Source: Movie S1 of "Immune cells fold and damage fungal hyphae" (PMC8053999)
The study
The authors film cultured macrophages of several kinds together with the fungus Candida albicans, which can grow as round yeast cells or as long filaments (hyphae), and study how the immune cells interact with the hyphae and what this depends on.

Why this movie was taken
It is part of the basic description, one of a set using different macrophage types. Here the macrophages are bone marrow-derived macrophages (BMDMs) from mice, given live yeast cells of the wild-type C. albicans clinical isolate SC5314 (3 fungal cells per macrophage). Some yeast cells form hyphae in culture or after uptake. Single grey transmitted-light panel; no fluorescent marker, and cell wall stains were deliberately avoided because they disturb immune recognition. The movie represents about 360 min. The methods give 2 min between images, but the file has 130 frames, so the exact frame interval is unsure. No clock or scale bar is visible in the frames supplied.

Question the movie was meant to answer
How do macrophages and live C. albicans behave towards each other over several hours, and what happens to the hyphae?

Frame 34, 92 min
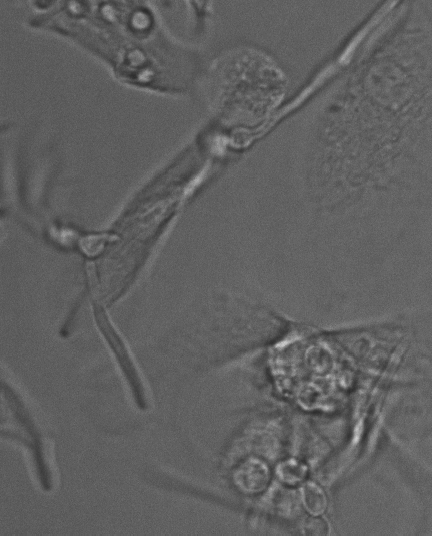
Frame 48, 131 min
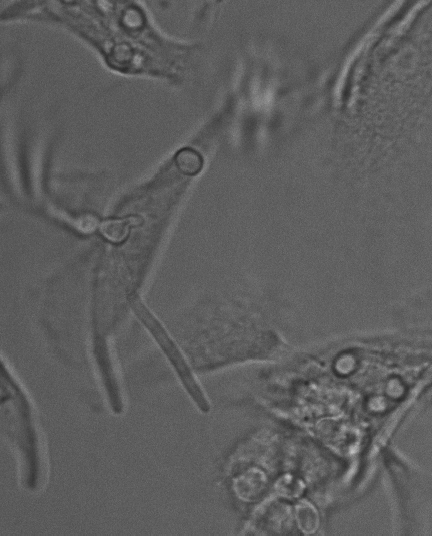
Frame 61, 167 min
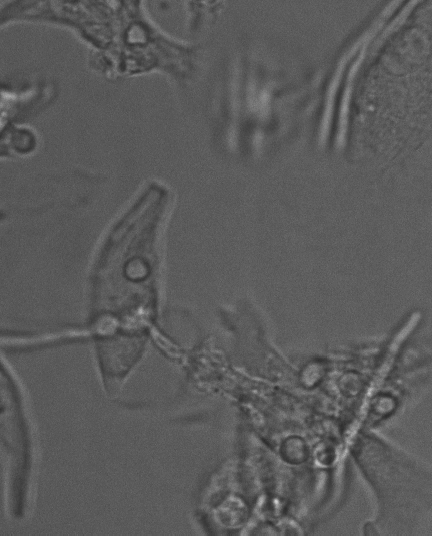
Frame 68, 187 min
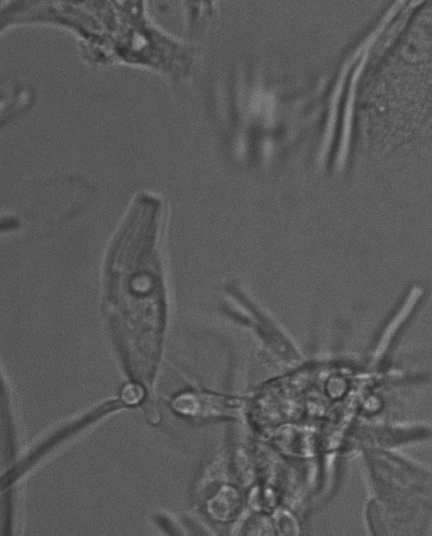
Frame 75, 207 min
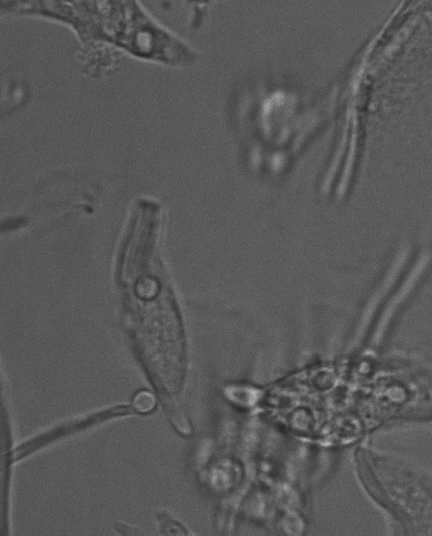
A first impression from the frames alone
A macrophage folds a live hypha almost double at a single elbow within about half an hour. Frames: the mother yeast starts at one cell pole and the tip at the other. A kink appears about three yeast diameters from the mother cell near 128 min. By about 156 min the angle has closed to roughly 25 degrees, the yeast lies mid-cell, both arms keep their length, and the whole filament fits closer to the cell outline. Growth or sliding would not give this. Inference: the macrophage applies a local bending load, probably by actomyosin through wall receptors, to package a target longer than itself. The background describes no such behaviour. The bend is one sharp hinge, not an even curve, so there is either a weak site in the wall (septum) or a locally focused force.

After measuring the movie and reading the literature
Immune cell folds a fungal filament in half
Over about half an hour one mouse macrophage closes a captured, living fungal filament like a penknife, bending it at what looks like a cross-wall already visible before capture was complete; this is the published result that the movie was made to show.

The cause cannot be tested in this movie: it carries no actin, myosin or septum label and no inhibitor. What follows separates what is seen from what is borrowed.

Seen: a Candida filament drifting in the medium is held by a spindle-shaped macrophage at about 60 min. It is one nearly straight tube with its yeast at the far end and a dark cross-band, probably a septum, 80-81 px from the yeast centre. The cell draws it in until the yeast sits at one pole and the tip protrudes at the other, still nearly straight at frames 40-46. Then it folds: 146° at 128 min, 89° at 145 min, 31° at 156 min, and 16-28° to about 260 min. The yeast stays about 83 px from the elbow, so the near arm turns as a rigid rod on a fixed hinge at the band. This is one event in one cell. The whole contour seems to lengthen by about 9%, so the first reader's claim that both arms keep their length holds for the near arm only. Jitter, repeated frames, crossing filaments and rotation do not explain the closure.

Folding occurs in all 4 of 4 other movies opened, though all were chosen to show it. In S6 and S7 fixed filaments fold, so growth is not needed. In S2 the match between an earlier mark and the elbow is only loose.

Borrowed: the paper shows in other cells that folding needs actin and myosin II and is aided by Dectin-1 and beta-2 integrin. Applying this here is reasonable inference. Whether force is local or spread is open. The yeast-bearing pole releases during the S1 fold, but the fall in yeast-tip distance follows from folding itself, the S5 bend begins with the yeast nearly still, and Fig. 2A shows actin at folds and septa. I therefore do not claim pole retraction as a mechanism.

The finding is the paper's own. Its title names it, its text says folds often fall on septal junctions, the Movie S1 legend describes it, and Fig. 1A(i) appears to be this event, matching frame 56 transposed. Later work extends it. Only the tracked angle and hinge distance of one hypha are added. The observation is real; its interpretation is partly supported by the movie and otherwise rests on the paper.

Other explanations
1. Two filaments crossing: under 2%. One filament with one yeast in f22-24; elbow closes at constant distance.

2. Already bent and rotating into view: about 2%. Nearly straight and in focus at f40-46; the yeast stays in focus. No z-stack, so not formally excluded.

3. Fungal growth or contact-guided turning: about 1%. Hinge is far behind the growing tip and fixed hyphae fold.

4. Pull by a neighbour cell or the abutting germling as main cause: about 5%. For: a rounded cell and partner germling were attached to the yeast end until about f36, and another germling lies across the cell during the fold. Against: detachment precedes folding by about 10 frames, and the fold persists after the germling leaves.

5. Force focused at the elbow versus spread load with a weak septum: unresolved; about 60% for a weak septum being the main reason for the site, lowered because Fig. 2A shows actin at folds and septa. Both can hold.

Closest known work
Nearest: PMC8053999 (opened), the source: same event, same septal reading, plus inhibitors and receptor tests. Left as new: only a frame-by-frame angle and hinge distance for one hypha.

PMC10581180 (parts opened): Cx43 and phagosome membrane integrity promote folding through Arp2-dependent actin. Same phenomenon, added mechanism.

PMC11482207 (passages opened): cites folding; reports fracture of internalised filaments at septal junctions and swelling of compartments.

PMC8585483 (not opened, abstract): actin 'teeth' and myosin-II constrict targets. Force on targets, no filament folding.

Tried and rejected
Repeats, jitter and focus as causes of the bend: rejected. Crossing filaments, rotation, growth: rejected. Weaker bands as the hinge: rejected. Constant length of both arms: rejected for the whole contour. Pole retraction as a general cause: not supported; in S5 the bend starts with the yeast nearly still. Exact septum-hinge match in S2: loose only (by eye). Fracture late in S1: filament hard to follow after about f106, not confirmed. No scale bar in S1, so no micrometres. Macrophages folding filamentous bacteria: searches 24 and 29 returned none, weak evidence of absence.

